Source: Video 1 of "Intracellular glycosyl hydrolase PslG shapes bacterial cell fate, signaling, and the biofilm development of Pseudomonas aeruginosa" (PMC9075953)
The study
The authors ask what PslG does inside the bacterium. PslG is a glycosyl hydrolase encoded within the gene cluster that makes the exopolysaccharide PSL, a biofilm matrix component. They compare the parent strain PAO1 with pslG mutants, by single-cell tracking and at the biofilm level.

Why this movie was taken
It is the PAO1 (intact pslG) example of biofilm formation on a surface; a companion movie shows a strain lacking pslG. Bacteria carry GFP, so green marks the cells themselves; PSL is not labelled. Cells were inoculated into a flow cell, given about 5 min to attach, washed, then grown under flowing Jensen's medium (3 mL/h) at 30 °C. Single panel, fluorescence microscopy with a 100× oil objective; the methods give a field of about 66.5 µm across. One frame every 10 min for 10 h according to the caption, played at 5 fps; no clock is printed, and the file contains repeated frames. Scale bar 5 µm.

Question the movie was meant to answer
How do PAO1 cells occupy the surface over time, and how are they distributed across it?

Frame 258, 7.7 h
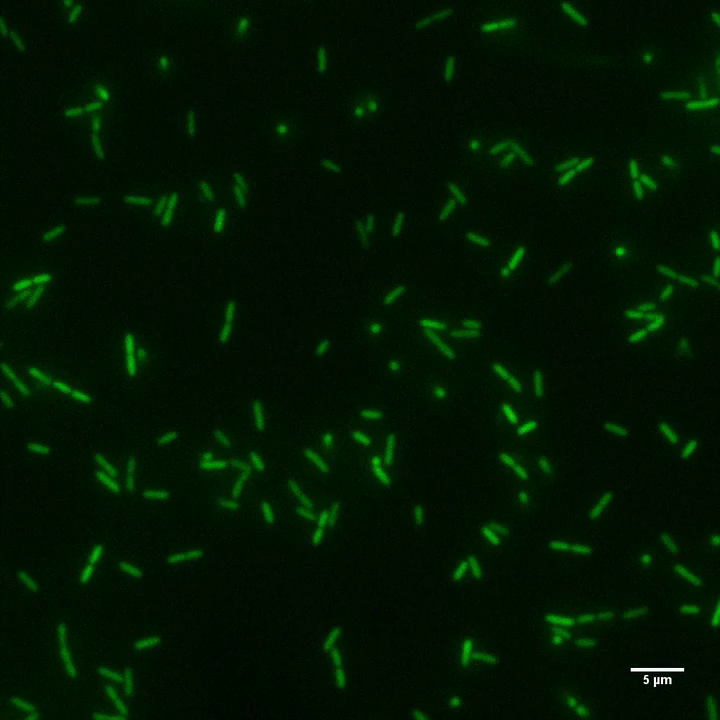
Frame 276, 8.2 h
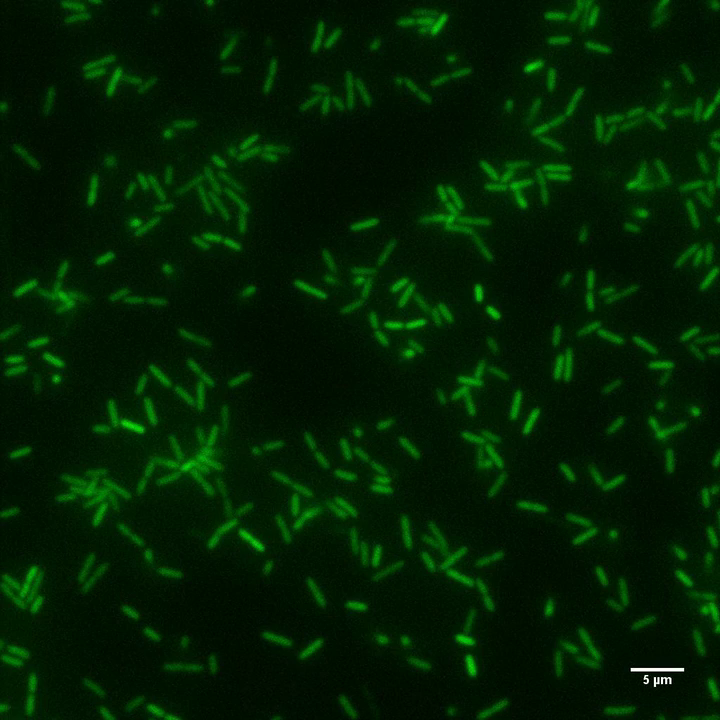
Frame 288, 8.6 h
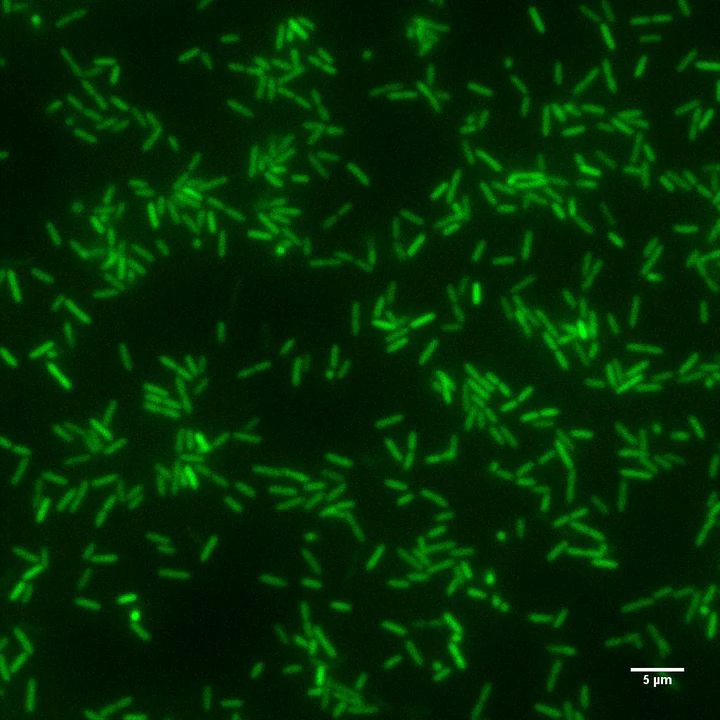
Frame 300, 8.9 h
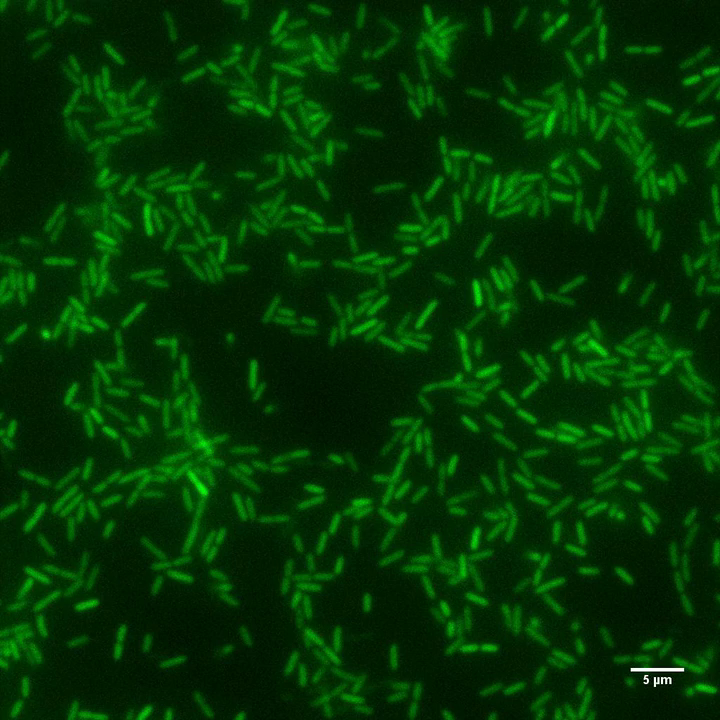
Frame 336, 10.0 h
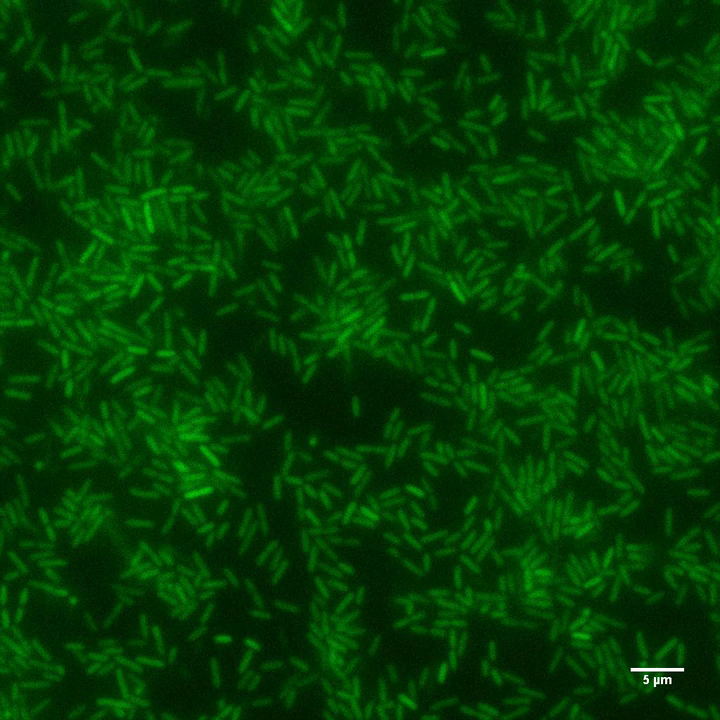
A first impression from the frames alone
Stationary, unusually bright cells mark the places where crowds later form. At 8.2 h the two bright sisters stand almost alone. One then holds its position within about 1-2 µm to 9.1-9.4 h and divides in place, while a raft of ordinary cells gathers beside it by 8.9-9.1 h. A second bright cell, possibly the departed sister, stays within about 2 µm from 8.6 to 9.4 h, and by 9.1 h a dense radial crowd has built around it. The lower-left star also keeps bright rods near its core while its other cells rearrange. Most neighbours change position between 10-min images, so these cells are unusually fixed. Inference: a minority of firmly attached cells, perhaps with high cyclic-di-GMP or more PSL, may act as anchors that slow passing cells. This would give crowding by capture instead of clonal growth. Main doubts: bright cells are the easiest to follow, only two or three cases exist, and overlap in a crowd can add brightness. The first bright sister, however, was bright before it had close neighbours.

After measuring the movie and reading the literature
Brighter bacteria stay put; crowd seeding unproven
In one film of Pseudomonas aeruginosa covering a surface, a cell was found in the same place ten minutes later for 60 of 182 sightings of very bright cells against about 638 of 3,322 sightings of dimmer-than-average cells, but whether bright cells gather crowds around them could not be shown.

What could not be tested comes first: there is no c-di-GMP or PSL signal, no faster imaging to follow lineages, and no second PAO1 film. Why cells are bright, and whether any of them anchors others, remains open.

The reader's clearest cell is real. A bright rod right of centre, about twice the typical brightness, moves less than 0.4 µm between images from frame 276 to 306 and divides in place at about 312. It is the only one of three named cases that is clearly a single fixed cell. The second bright cell may be its departed sister, but two 10-min gaps leave that unproven.

Across this film brighter cells stay more often. A cell of the same place and angle is found in the next image for about 60 of 182 very bright sightings, against 638 of 3,322 sightings of dimmer-than-average cells; chance is about 10%. The link survives adjustment for crowding, length and frame, and removal of the named sites. In thinly covered places it is about 20 of 97 against 26 of 299. Detection does not favour bright cells. But two thirds of bright sightings did not stay, and 2 of 12 image pairs went the other way. The ΔpslG film points in the same direction, confounded by fixed clumps.

The claim that bright cells mark future crowds is not supported. None of three named places shows clear later-only crowding. A raft comes to the first sister, then the place is roughly average; the second site and the star were already crowded, although fluorescence at the second site peaks after the bright cell arrives. Bright cells as a whole gain 0.01-0.17 SD more crowding than expected, every interval including zero. One added rod is 0.34-0.41 SD, so an effect of that size is not firmly excluded at 3 images.

Evidence the other way must be stated. Bright cells already settled for two images gain 0.49 SD after 2 images and 0.35 after 4, on about ten sites, while ordinary settled cells gain none. The effect is absent at 1 and 3 images and in fluorescence. Less strict analyses gave more positive values, but counted sites repeatedly or chose cells by later behaviour. I put anchoring at 25%.

The nearest work I opened found that PAO1 cells bright for a c-di-GMP reporter move less and found microcolonies (PMC6615863), and the source paper cites this idea. What is left is a modest extra case, in one film, with a tag of unstated kind.

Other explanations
1. Bright settled cells are anchors that capture passers-by (the reader's view). For: a raft arrives beside sister 1 while sister 1 has not divided; settled bright cells gain 0.49 [0.22,0.77] SD at 2 images and 0.35 [0.06,0.69] at 4 (8-14 sites per lag); bright cells settled one image gain 0.14 [0.00,0.28] at 2 images; ordinary moving cells average -0.15 to -0.16 in the a check table, below bright cells. Against: settled bright gains are 0.08, 0.13 and 0.21 at 1, 3 and 5 images with intervals including 0; the fluorescence measure includes 0 at every lag; 0 of 3 named places shows clear later-only crowding; all bright cells together gain 0.01, 0.14, 0.17, 0.05, 0.01 (39-52 sites), intervals including 0. Likelihood about 25%.
2. Crowding holds cells and bright ones are easiest to follow. For: density predicts staying. Against as sole cause: brightness still counts in thinly covered places. Contributes; alone about 15%.
3. Optical brightness: overlap, end-on cells, flatter contact. Loosely attached or tilted cells could be dimmer and more mobile. Not excluded; as a partial cause about 40%. Sister 1 was bright while flat and alone.
4. High c-di-GMP or more PSL. Reporter work links high c-di-GMP to staying (PMC6615863). In the passages read, this movie is only called Gfp-tagged and the pCdrA::gfp reporter is described elsewhere. Untestable here; about 15%.
5. Tracking bias: recall does not rise with brightness; about 5%.
Counterexample, incomplete because at the edge: one very bright cell and its two daughters, frames 96-126, leave the field without a crowd forming.

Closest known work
Nearest opened: PMC6615863 (Armbruster et al. 2019; passages). Same: PAO1 cells and families that are brighter move less (rho -0.53 for families, -0.40 for single cells), stay bright through generations and found microcolonies. Differs: GFP there is a c-di-GMP reporter, with lineages tracked, and microcolonies come from daughters staying. Left as new: only that a similar staying link appears in one film with a tag described simply as Gfp; capture of other cells is not established.
PMC9075953 (source, opened): cites staying of high c-di-GMP daughters and rich-get-richer PSL clustering; no test in Video 1.
PMC3861689 (unequal c-di-GMP after division): search result only, checks. PMC6029103 (Psl and two attachment phenotypes): search result only, a check. Zhao et al. 2013 (Psl trails): not opened, known from citations in checks.

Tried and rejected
First segmentation missed crowded cells; replaced, still splits some rods at the septum.
Crowd gain, all versions. A check (cells not grouped by site): bright cells gained 0.10-0.17 SD at lags 1-3 by area (p 0.007-0.03) and 0.14 by fluorescence at lags 3-4 (p 0.02-0.03); bright staying cells 0.18-0.36 by area at lags 1-3 and 0.26-0.45 by fluorescence at lags 2-4. These count the same site repeatedly. A check (averaged by site): bright 0.12, 0.18, 0.03 at lags 2-4, intervals including 0; bright cells that will stay 0.25 [0.01,0.49], 0.48 [0.20,0.75], 0.29 [-0.02,0.61]; without named sites 0.31, 0.60, 0.38. These choose cells by later behaviour, so crowding could cause the staying. A check (past staying only): 0.08, 0.49, 0.13, 0.35, 0.21; only lags 2 and 4 exclude 0. The a check upper limit for all bright cells at lag 3 is 0.36 SD, about one rod (0.34-0.41 SD), so a one-rod average effect is not firmly excluded. No correction for multiple lags was made.
Seven searches found no paper testing an ordinary GFP tag against staying.

